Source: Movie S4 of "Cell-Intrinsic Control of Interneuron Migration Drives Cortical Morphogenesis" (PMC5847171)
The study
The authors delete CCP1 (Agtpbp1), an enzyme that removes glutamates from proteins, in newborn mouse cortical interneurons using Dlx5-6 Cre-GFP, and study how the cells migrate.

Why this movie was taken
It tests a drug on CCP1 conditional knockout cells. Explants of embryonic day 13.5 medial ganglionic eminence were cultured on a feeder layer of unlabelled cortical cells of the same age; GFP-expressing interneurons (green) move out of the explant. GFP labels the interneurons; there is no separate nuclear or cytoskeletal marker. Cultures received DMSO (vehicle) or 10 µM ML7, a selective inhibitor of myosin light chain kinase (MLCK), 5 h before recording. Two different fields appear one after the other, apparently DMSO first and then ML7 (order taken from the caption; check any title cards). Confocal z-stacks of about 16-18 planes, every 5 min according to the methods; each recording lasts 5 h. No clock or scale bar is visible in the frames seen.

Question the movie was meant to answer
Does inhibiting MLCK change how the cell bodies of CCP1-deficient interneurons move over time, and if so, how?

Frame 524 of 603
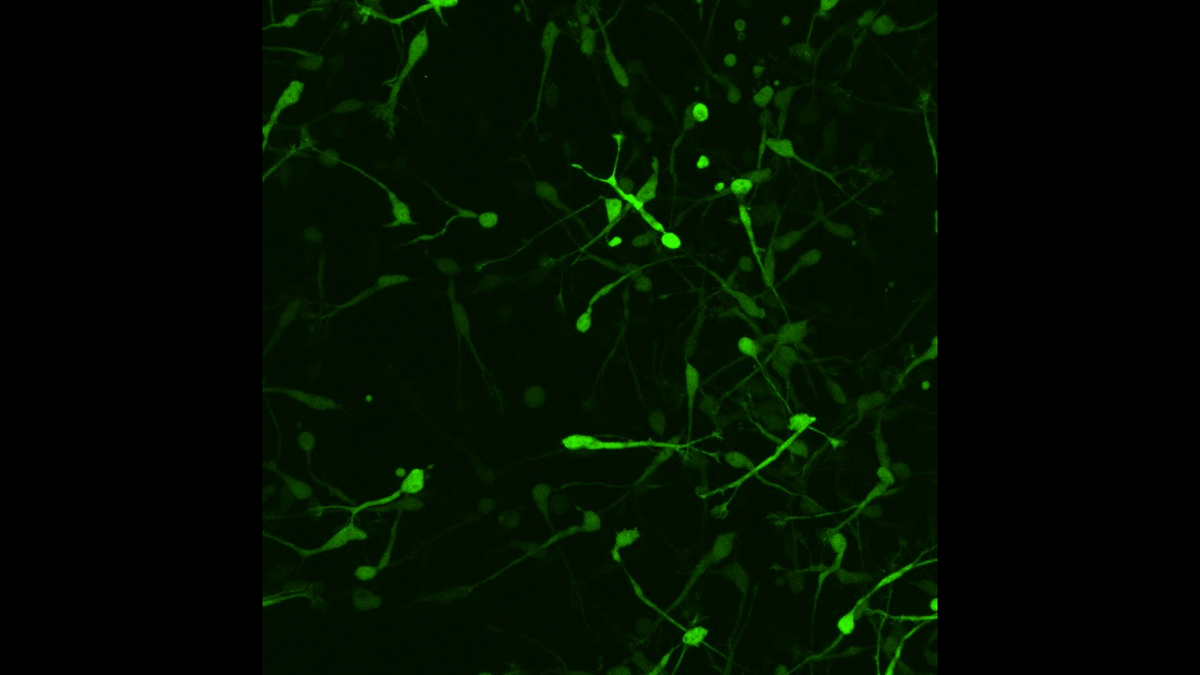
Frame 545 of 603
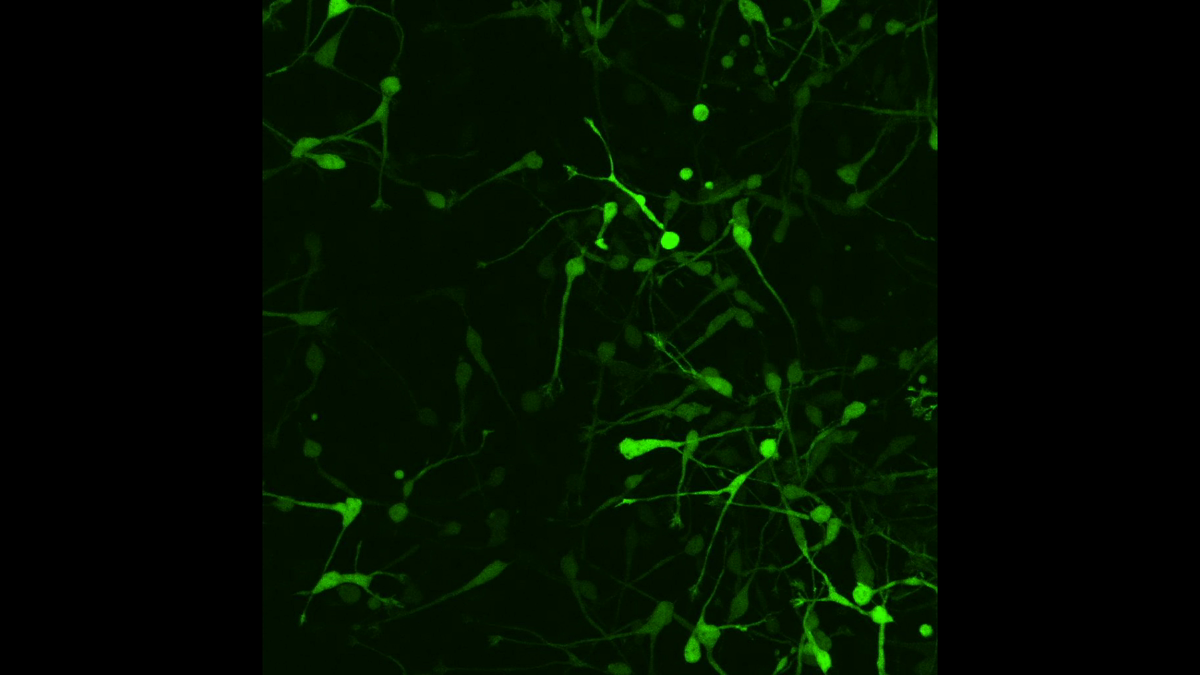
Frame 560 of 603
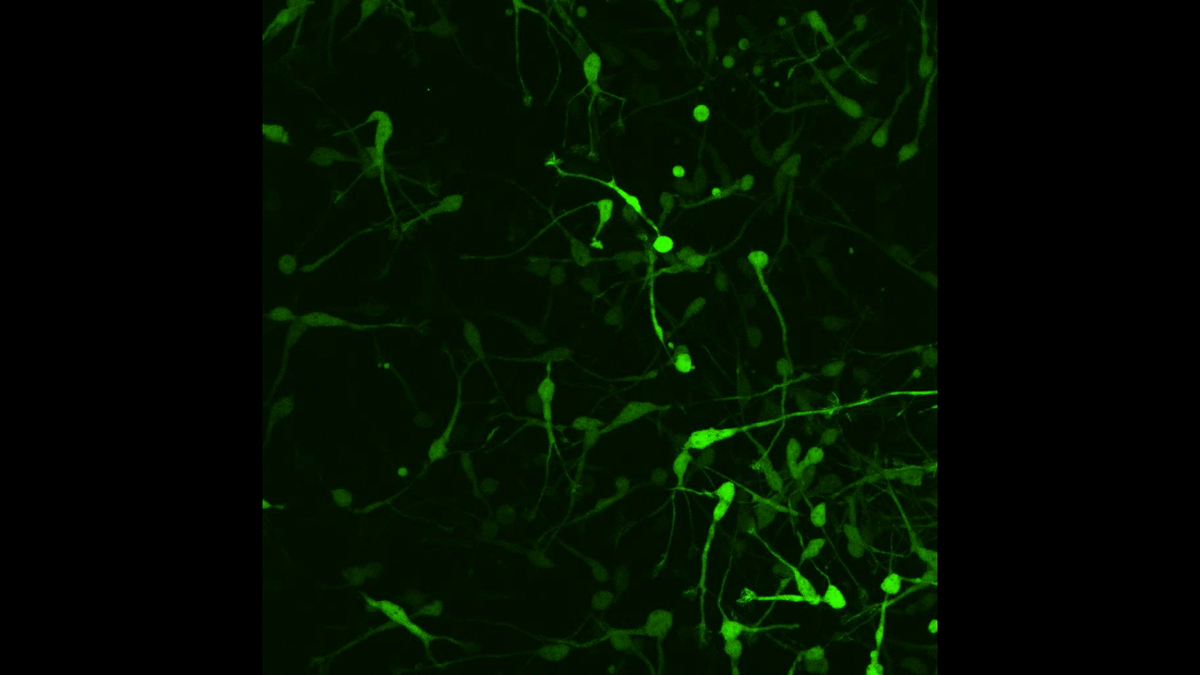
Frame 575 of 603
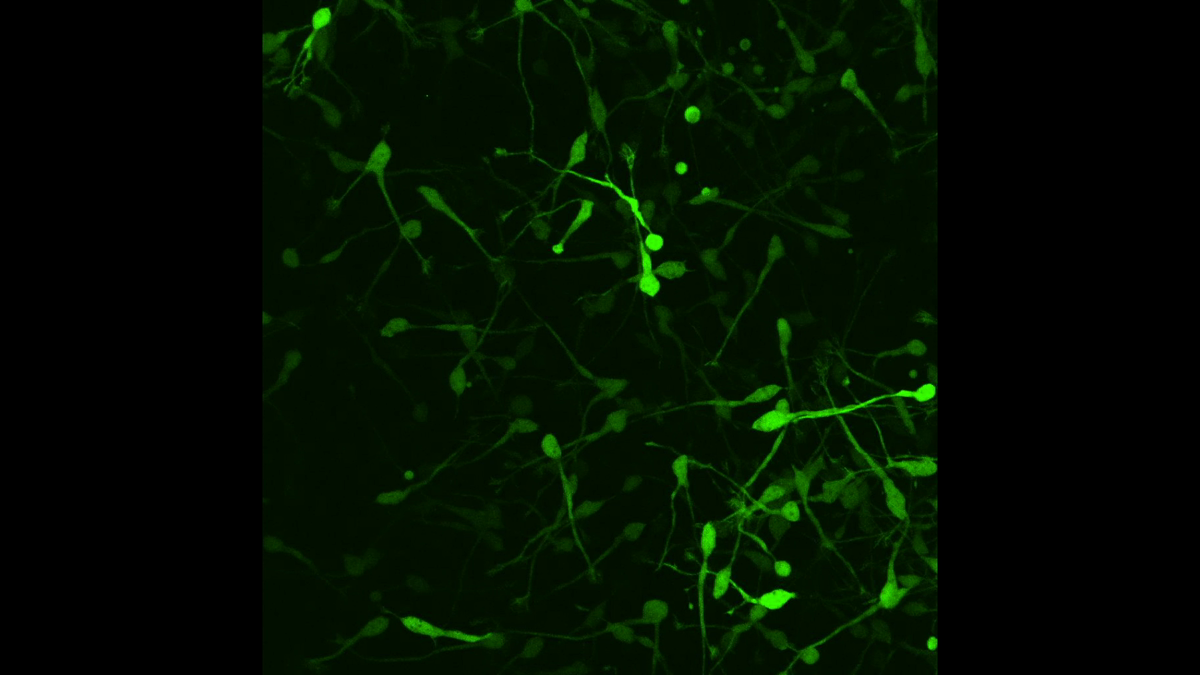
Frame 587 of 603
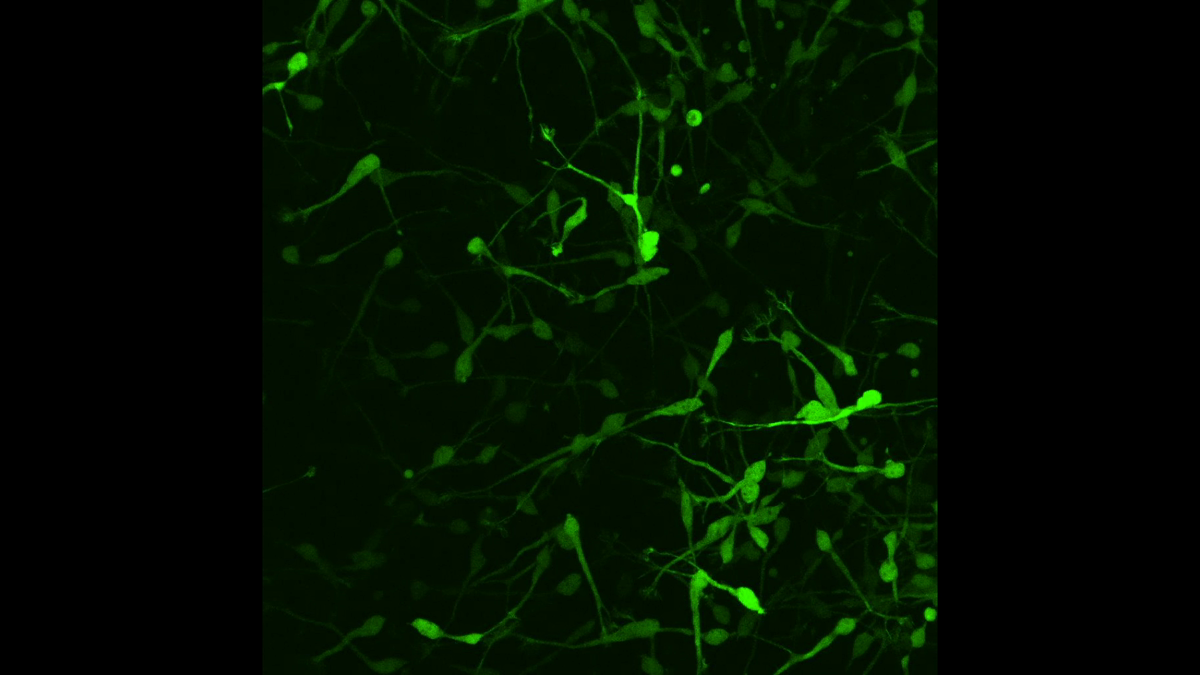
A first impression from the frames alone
The stalled cell's slow creep may be passive: nearby inert fragments shift the same way while distant debris does not. Seen in frames: a small round fragment just above the stalled soma shifts in the same direction as the soma, and by a similar distance, from 505 to 602. The ring-derived body farther up shifts less, and a small body at lower left stays almost fixed. Inference: the feeder layer is flowing or being pulled locally, so the 'creep of one to two soma widths' in the notes may contain almost no active soma movement. The cell would then be a true non-translocator with a live leading process. Local substrate motion would also add false movement to any soma displacement or pause measurement. Positions were judged by eye from contact sheets.

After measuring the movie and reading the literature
Stalled neuron and nearby debris shift alike
In one drug-treated culture a nearly stalled neuron and a piece of debris beside it ended up shifted by a similar distance, but the same neuron had earlier crept just as far while its debris neighbours barely moved, so the movie cannot show that the layer of cells underneath carried it.

The deciding test cannot be run: the feeder cells are unlabelled, so their movement is not seen. What follows concerns one interneuron in one ML7 field.

This movie asks whether blocking myosin light chain kinase restores pauses in interneurons lacking CCP1. One bright cell hardly advances while its leading process stays alive. The first reader noticed debris shifting with it and suspected that the feeder was carrying it.

The shift is real. From about frame 505 to 597 the soma ends 31 px to the left, 1.6 of its diameters, and the fragment above it 34 px away in a direction 24 degrees different. The ring-derived body moves 13 px. All 3 debris bodies tracked near the cell go leftward, while 6 of 7 distant bodies move less than 9 px; the seventh wanders 23 px. Stage drift is excluded.

Whether the soma was carried is another matter. Two measurements favour carrying: its velocity correlates with the ring body's (r = 0.54, p = 0.03), and during 495-561 it matches the mean of fragment and ring in x. Others speak against a single moving sheet: fragment and ring separate by 17 px, the fragment travels mainly before 561, and the second fragment mainly later. The opposite timing of soma and fragment is not significant (p = 0.06), and disappears when the period in which another bright cell overlaps the soma is left out. The soma seems to come closer to the swelling in its own process, but the interval includes no change (-16 to +2.7 px).

The clearest evidence comes from earlier. Between about frames 456 and 504 the same soma, followed in every source frame, crept 33 px while both tracked neighbours moved only 7 and 4 px. So the cell does not need moving debris around it to creep that far. That the creep was active is inference, and it does not settle the later interval.

A passing interneuron lies beside the fragment at its fastest moment, but speed does not follow nearby GFP in any of 3 bodies. Dragging of dead cells by astrocytes is known from injured cortical cultures (PMC3312890).

Even if all the late creep were passive, it averages 1 px per step, less than the soma's median step of 2.5 px, which includes localisation noise. The control field and Movie S1 hold too little debris for comparison. The passages and figures read (1, 2, S1, S2) do not mention it.

Conclusion: the shared shift is confirmed; passive carrying after 505 is possible but untested, and it does not account for the cell's earlier creep.

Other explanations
1. Local, non-rigid flow or pulling of the feeder carries soma and debris after 505. About 30%. For: 3 of 3 near debris bodies leftward, 6 of 7 distant bodies under 9 px, soma-ring r = 0.54 (p = 0.03), soma-swelling distance not significantly changed. Against: it must begin around 505, since the soma crept equally far before with 2 of 2 neighbours nearly still; fragment and ring separate by 17 px; subtracting their mean leaves (-9.8, -7.1) px; only three markers.
2. Contact with passing interneurons or unlabelled feeder cells moves soma and debris. About 15% as single cause. For: a dim cell passes the fragment at about 527-537 and a bright cell overlaps the soma from about 561. Against: speed vs nearby GFP is not significant in 3 of 3 bodies (r = 0.11, -0.30, 0.29).
3. Stage or registration drift. Below 3%: distant bodies do not share the shift.
4. Identity swap or merging. About 2%: identity holds in all source frames 423-509 and the shift is already 15 px by 543-561; only the last positions are exposed to overlap.

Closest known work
Nearest: PMC3312890 (opened, passages): in cortical cultures after scratch injury, astrocytes attach to dead cells and drag them. Same: debris relocated by living cells in neural culture. Differs: injury and astrocytes; no creeping neuron. Left as new: only that debris beside one nearly stalled interneuron shifted with it in an MGE/feeder culture.
PMC7642122 (opened, passages): same kind of assay; tracks are stopped when a cell is stationary for 60 min; no feeder displacement in the passages read.
PMC4522564 (opened, passages): MGE cells on cortical cells vs N-cadherin and laminin; nothing on feeder movement in the passages read.
PMC8356022 (opened, passages): slow passive displacement of photoreceptor nuclei, likely by neighbours; different tissue.
Traction-force papers (not opened): cells displace substrate beads.

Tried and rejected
Soma-fragment anticorrelation as evidence against carrying: r = -0.50 but p = 0.06, and -0.10 before the overlap, so withdrawn. Shortening of soma-swelling distance as proof of movement within the cell: interval includes zero, withdrawn. Contact dragging by GFP cells: not significant in 3 of 3 bodies. Global jitter: no consistent step correlation. Static-body map in DMSO and Movie S1: too few bodies, although the same search finds the visible debris in ML7. The first seeded tracker lost the fragment and was re-anchored at 16 frames. Conversion to um: no scale.

